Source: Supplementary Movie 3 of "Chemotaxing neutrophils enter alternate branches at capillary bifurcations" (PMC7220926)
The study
The authors image neutrophils moving through capillaries in mouse liver and lymph node, and human neutrophils in microfluidic channels, to study which way cells go when several arrive at a fork one after another, and what influences that choice.

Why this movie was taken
It is the first in vitro version of the capillary observations. Neutrophils isolated from healthy donors' blood migrate in a device with two successive levels of bifurcation leading towards chemoattractant reservoirs, along a gradient of the peptide fMLP. There is no imposed flow. Neutrophils are blue (Hoechst, a DNA dye). The channels appear as grey lines on black; how this grey view was produced is not stated. Single panel: one channel at the bottom splits into two, then four at the top; many cells lie below the bottom entrance. The printed clock runs from 0 to 15 min over 16 frames, about 1 min apart. No scale bar; the channel cross-section of this device is not stated.

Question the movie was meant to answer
When neutrophils reach a fork one after another, which branch does each one enter?

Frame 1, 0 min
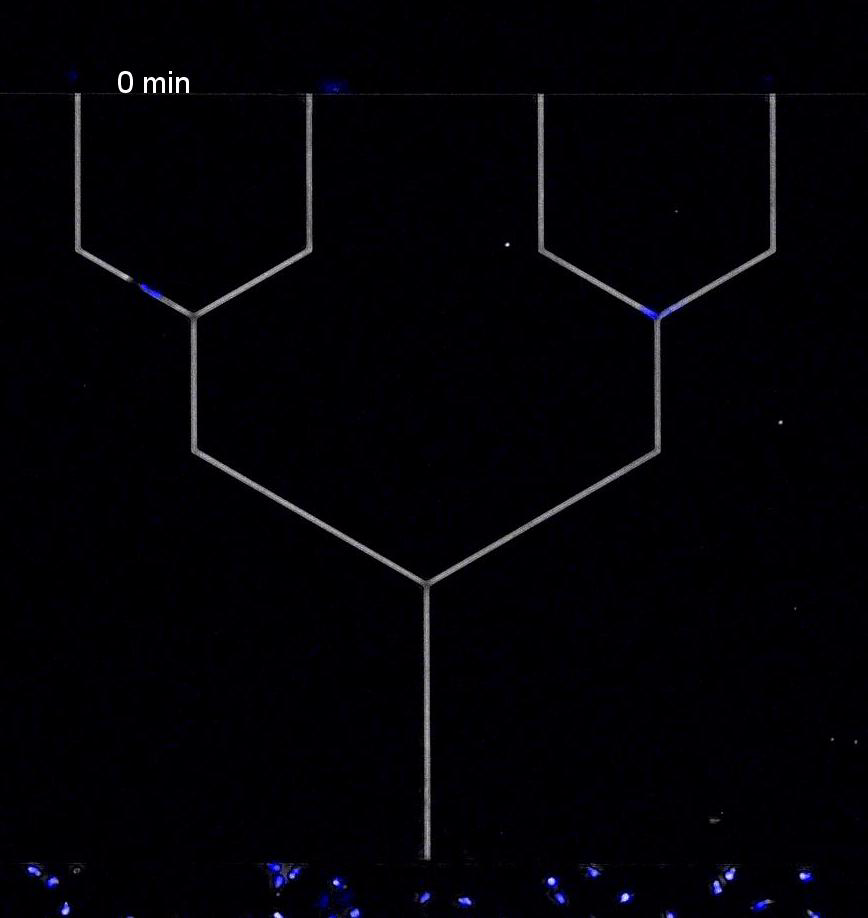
Human neutrophils here crawl, with no imposed flow, from a loading chamber through a capillary-like channel that forks twice before reaching the fMLP reservoirs. Neutrophils sense fMLP through formyl peptide receptors, whose Gi signalling builds actin at the front while myosin contracts the rear. Their lobed, pliable nucleus lets them squeeze through narrow passages. At a symmetric fork, a lone cell should find similar attractant in both arms, and in other confined settings such cells extend a front into each arm until one wins. The experiment asks whether a cell already inside one arm changes the choice of the next. It might do so by obstructing the channel, hindering fMLP diffusion, or removing or breaking down the peptide; these are possibilities, not yet observations.

Migration is already under way. One neutrophil has entered the outer arm beyond the left upper fork, its nucleus drawn out along the channel; the dark gap just ahead is probably its nucleus-free front filling the lumen. At the right upper fork, Hoechst signal reaches into both arms, more strongly into the inner one, so a nucleus is probably straddling the junction, though two adjoining cells cannot be excluded. The entry channel and first fork are empty, so the next arrival there will meet no cell immediately ahead. Many neutrophils wait in the chamber, and faint signals near the outlets may be cells that have already passed through.

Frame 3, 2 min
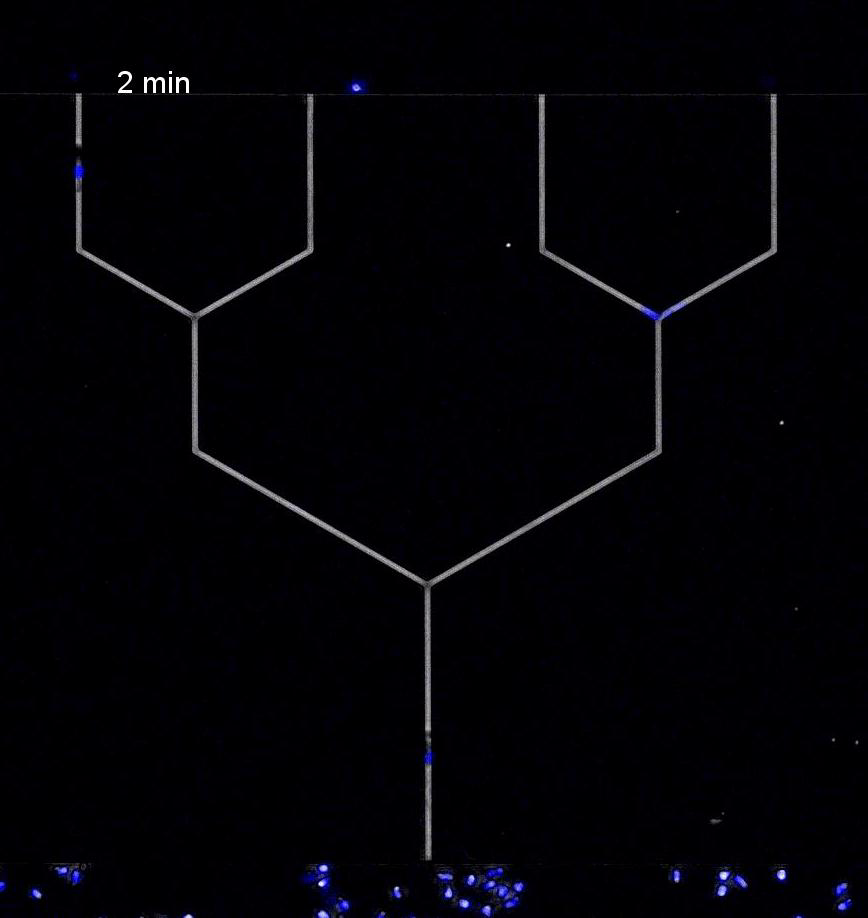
The two moving neutrophils crawl persistently toward the fMLP, each carried by a polarised front. The leading cell rounds the bend in the outer left arm without visible delay and is already well up the last straight segment. Its dark, probably nucleus-free front stays ahead of the Hoechst signal throughout, which supports the earlier reading of its polarity. Its nucleus has become more compact, so it probably deforms and recoils as actin pushes ahead and myosin squeezes behind. A second neutrophil has entered the shared channel with the same front-first arrangement and a similar speed; at this pace it should reach the first fork in about two minutes, with the leader still the only moving cell ahead.

At the right upper fork the Hoechst signal has not moved and shows no dark front. This weakens the idea of a cell choosing between arms: a stuck cell or DNA residue is now more likely, and it could partly obstruct that side.

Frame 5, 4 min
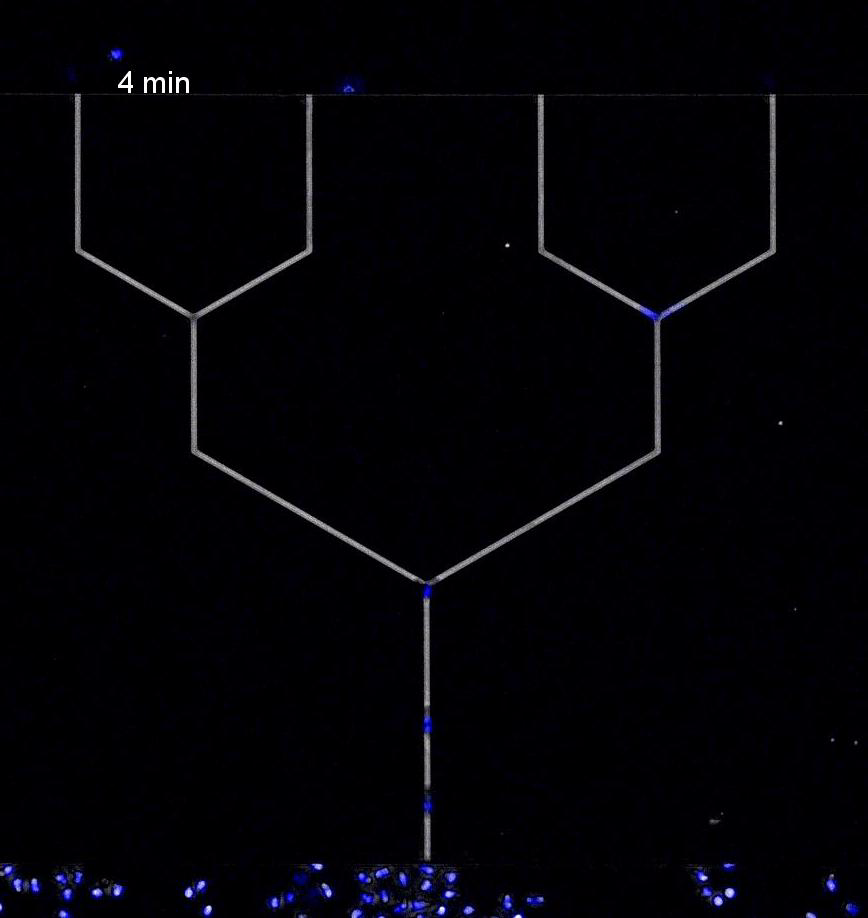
Neutrophils now form a queue of three in the entry channel, setting up the test of sequential choice. The first has crawled steadily to the fork, as predicted, and its nucleus sits just below the junction. Dark patches at the base of both arms suggest that its actin-rich front is probing both branches, with no winner yet. It meets no cell immediately ahead: the earlier leader left the outer left arm within a minute and is probably the cell now crawling in the reservoir, so confinement did not trap it.

The second neutrophil moves somewhat faster and has narrowed the gap; the third entered within the last minute. They should reach the fork soon after the first commits, while it may still occupy an arm. More cells now cluster near the entrance, consistent with fMLP reaching the chamber there, although signals released by neutrophils themselves could contribute.

The unmoving Hoechst signal at the right upper fork again favours a stuck cell or DNA residue.

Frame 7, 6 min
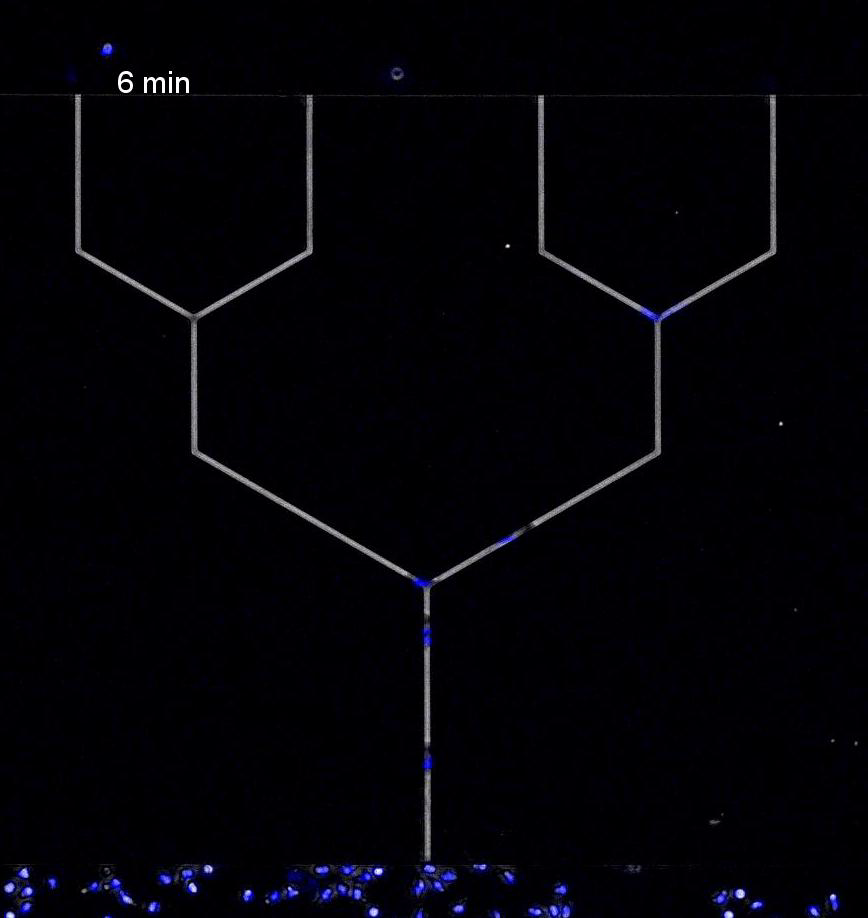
The first two neutrophils of the queue are taking opposite arms. The first resolved its fork within a minute: its nucleus stretched into the right arm, while a dark patch, probably its losing front, lingered at the base of the left arm. Whether that front had fully withdrawn before the next cell arrived is not seen, because the second cell already covers that base a minute later. The first cell slowed to less than half its speed while turning, then sped up with its front again leading.

The second neutrophil reached the fork with that cell still in the right arm. Its nucleus now bends into the left arm, though a faint dark patch at the right base suggests part of the cell still probes there. The occupant, filling its lumen, could hinder fMLP diffusion, consume the peptide or add hydraulic resistance, leaving the empty arm more favourable. One opposite choice could still be chance. The possible obstruction at the right upper fork did not deter the first cell.

The third neutrophil follows closely, and a fourth has entered. If recent occupancy biases the choice, the third should go right.

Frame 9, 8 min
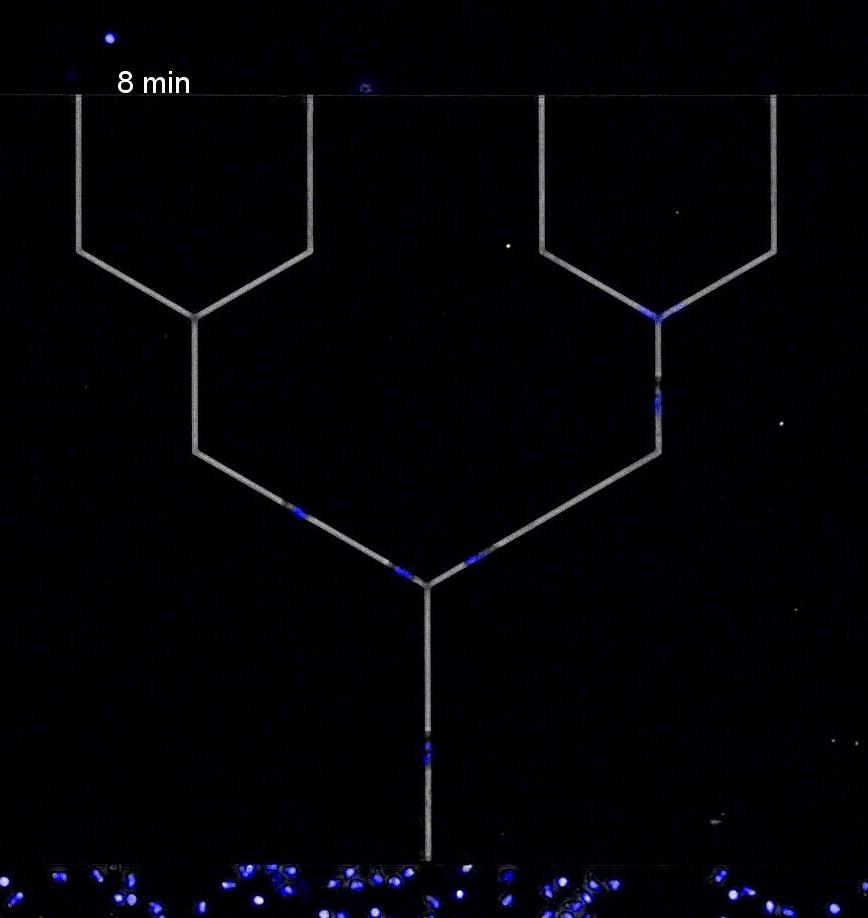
The queue is now alternating at the first fork. The third neutrophil bent its nucleus into the right arm within a minute, as predicted, and the fourth then entered the left, giving right, left, right, left. After the first choice, chance alone would give this run one time in eight, so it is suggestive only. The third cell met one neutrophil in each arm, so a simple count could not have decided it; it chose the arm whose occupant was farther ahead. The fourth entered an arm still occupied, so occupancy does not forbid entry. The newest occupant probably weighs most, by locally depleting or blocking fMLP or by loading the fluid column.

The third cell crawled at about half the fourth's speed while negotiating the fork, perhaps resolving competing fronts. The first cell rounded its bend without slowing, so turning alone costs little. It should next meet the unmoved Hoechst signal at the upper fork, while a fifth cell approaches the first fork.

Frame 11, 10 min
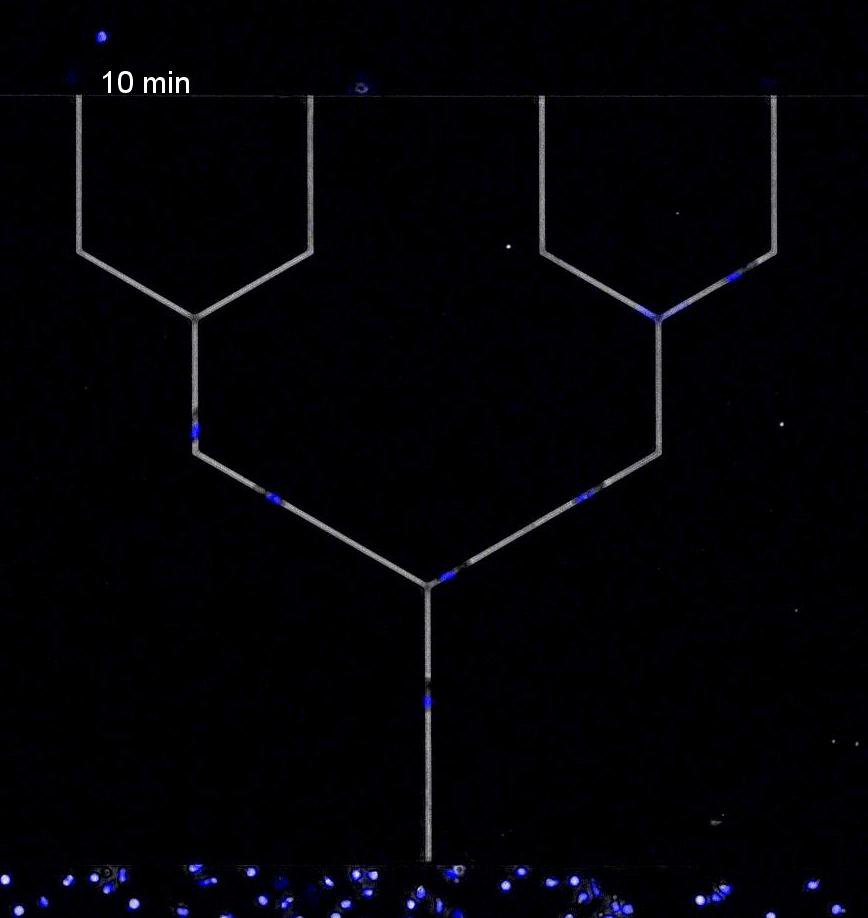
The first fork keeps sorting arrivals alternately: the fifth neutrophil has entered the right arm, extending the run to right, left, right, left, right (1 in 16 by chance after the first choice). This choice weakens my emphasis on how far ahead the newest occupant is: a minute earlier, the third and fourth cells were almost equally far from the fork. The left arm, however, held two neutrophils and the right only one below the upper fork, as the first cell was already reaching that fork. Greater hydraulic load or fMLP depletion on the left could therefore explain it. The fifth cell crawled through without slowing, suggesting one front won quickly, and the third has regained speed.

At the right upper fork, the first cell pushed dark fronts into both arms at 9 min, then entered the less stained outer one without delay. The Hoechst-stained material there yielded: as the fronts met it, it shifted slightly farther into the arms, and it was already fading before the cell arrived. It therefore does not plug the junction and is more likely loose DNA residue than a wedged cell, though it might have biased the choice. A sixth neutrophil follows; continued alternation predicts left.

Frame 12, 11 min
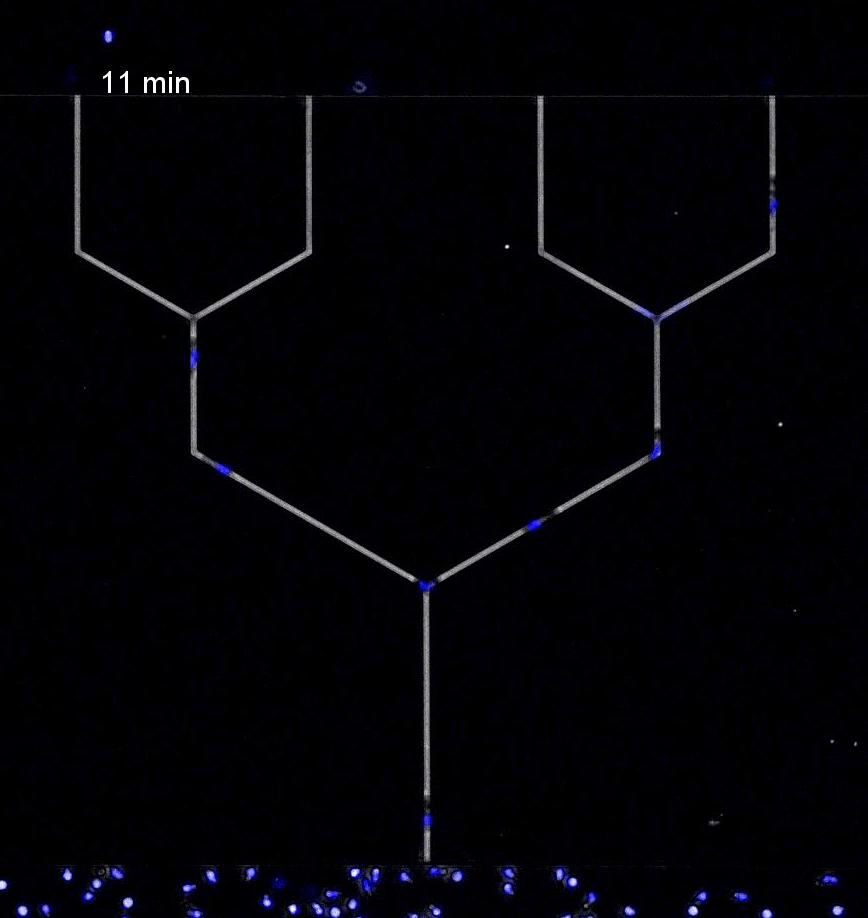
The sixth neutrophil is now at the first fork and has not committed. Its nucleus sits across the junction, and short dark patches of similar length at the base of both arms suggest that its actin-rich front has split and the two parts are still competing. It crawled quickly up to this point, so the single frame shows a decision in progress rather than a proven delay.

The cells ahead set up a useful test. Each arm now holds two neutrophils below its upper fork, so equal local counts should give no preference. The newest occupant on the right, however, is only about half as far from the junction as the nearest one on the left. A left choice would therefore favour recent, nearby occupancy, although the first cell, now in the last segment of the right outer arm, may still add some load there.

Both left-arm cells crawled somewhat slower than those on the right, for unclear reasons. The second neutrophil is nearing the unoccupied left upper fork, and a seventh has entered.

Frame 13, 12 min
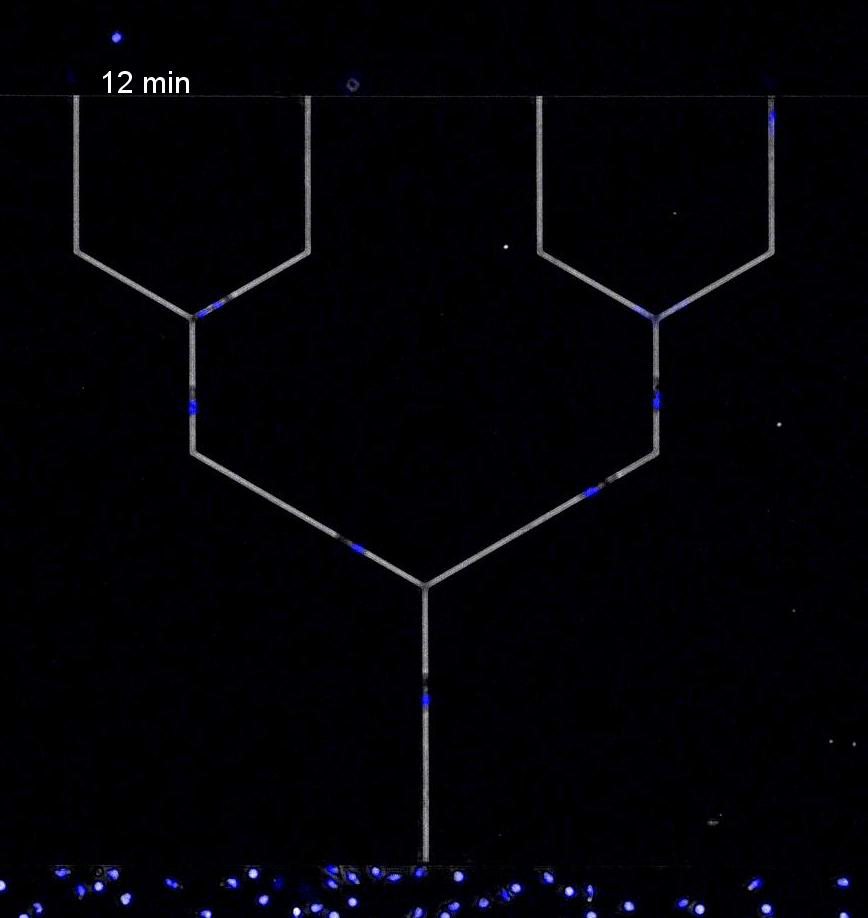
The sixth neutrophil has resolved its split front in favour of the left arm, giving right, left, right, left, right, left (1 in 32 by chance after the first choice). Each arm held two cells below its upper fork, so the choice favours a recent, nearby occupant over a simple count. A small fMLP or load difference probably tips the competition. In neutrophil-like HL60 cells at symmetric forks, actin is enriched in both fronts, their speeds diverge only late, and myosin gathers in the loser after the decision (PMC10150694). Here the right base is now clear and the nucleus well into the left arm behind a single front, so the contest ended within a minute.

At the left upper fork, the second neutrophil stretched its nucleus into the inner arm, opposite the early leader's choice. That leader left many minutes ago, so this need not be a response to it.

The two left-arm cells below the upper fork now outpace their right-arm counterparts, so my earlier side difference in speed was not lasting. The seventh approaches the first fork quickly; both occupant proximity and alternation predict right.

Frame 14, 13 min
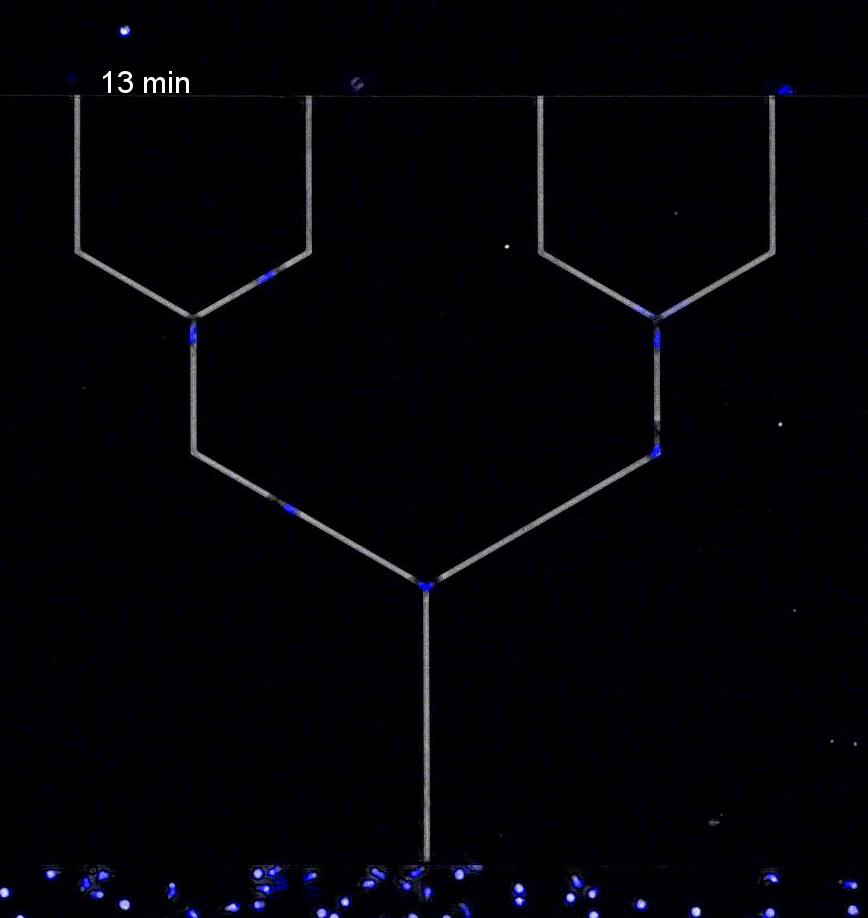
The seventh neutrophil is now negotiating the first fork and has not committed. Its pliable nucleus is spread into a V across the junction, and short dark patches at the base of both arms suggest two actin-rich fronts still competing. The two reach about equally far, so no winner shows. It crawled here faster than any other cell in the channels this minute, so one frame cannot show a delay. Each arm again holds two neutrophils below its upper fork, but the nearest on the left is only about 60% as far away as the nearest on the right, so recent occupancy still predicts right.

The upper forks now offer a useful comparison. The fourth neutrophil's front has reached the left fork while the second occupies the inner arm, predicting the outer. The third neutrophil's front has reached the right fork just after the first emerged into the reservoir, so both arms ahead lack a moving cell and neither should be favoured, unless the fading, slightly displaced Hoechst-stained material matters. No eighth cell follows, so the queue has a gap.

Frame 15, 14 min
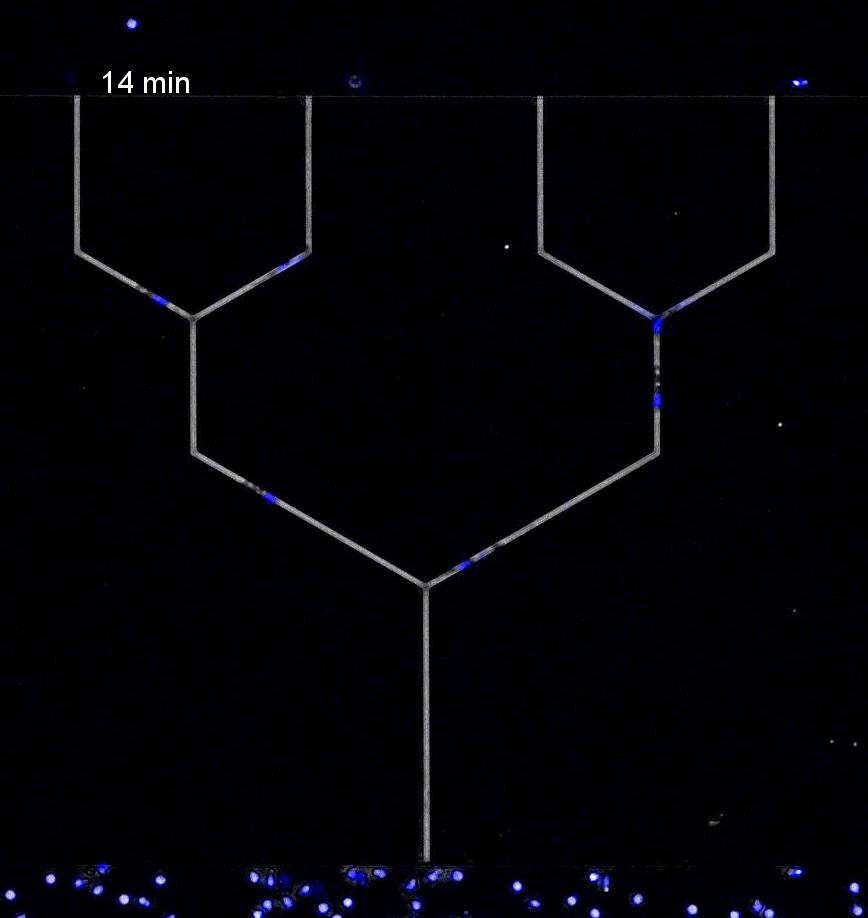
The seventh neutrophil has resolved its two fronts in favour of the right arm, as predicted. All seven queue cells have now alternated at the first fork (1 in 64 by chance after the first choice). Its stretched nucleus trails behind a single front, and the left base is clear, so the losing front retracted within a minute. The same rule held one level up: the fourth neutrophil took the left outer arm while the second still occupied the inner one.

All six neutrophils in the channels slowed together, to about half their mean speed of the minute before. The second and sixth lost most of their speed in arms without a fork, so decision-making cannot explain it all; the fourth slowed only modestly while crossing. Cells in the chamber did not slow in step, which argues against a shorter interval between frames. A shared cause such as a flattening fMLP gradient, receptor desensitisation or hydraulic coupling is possible, but nothing here reports it.

At the right upper fork, the third neutrophil's nucleus has nearly stalled just below the junction, but its front already extends into the outer arm alone. The choice is therefore probably made and the nucleus lags. The fifth cell is closing in behind, while the entry channel remains empty.

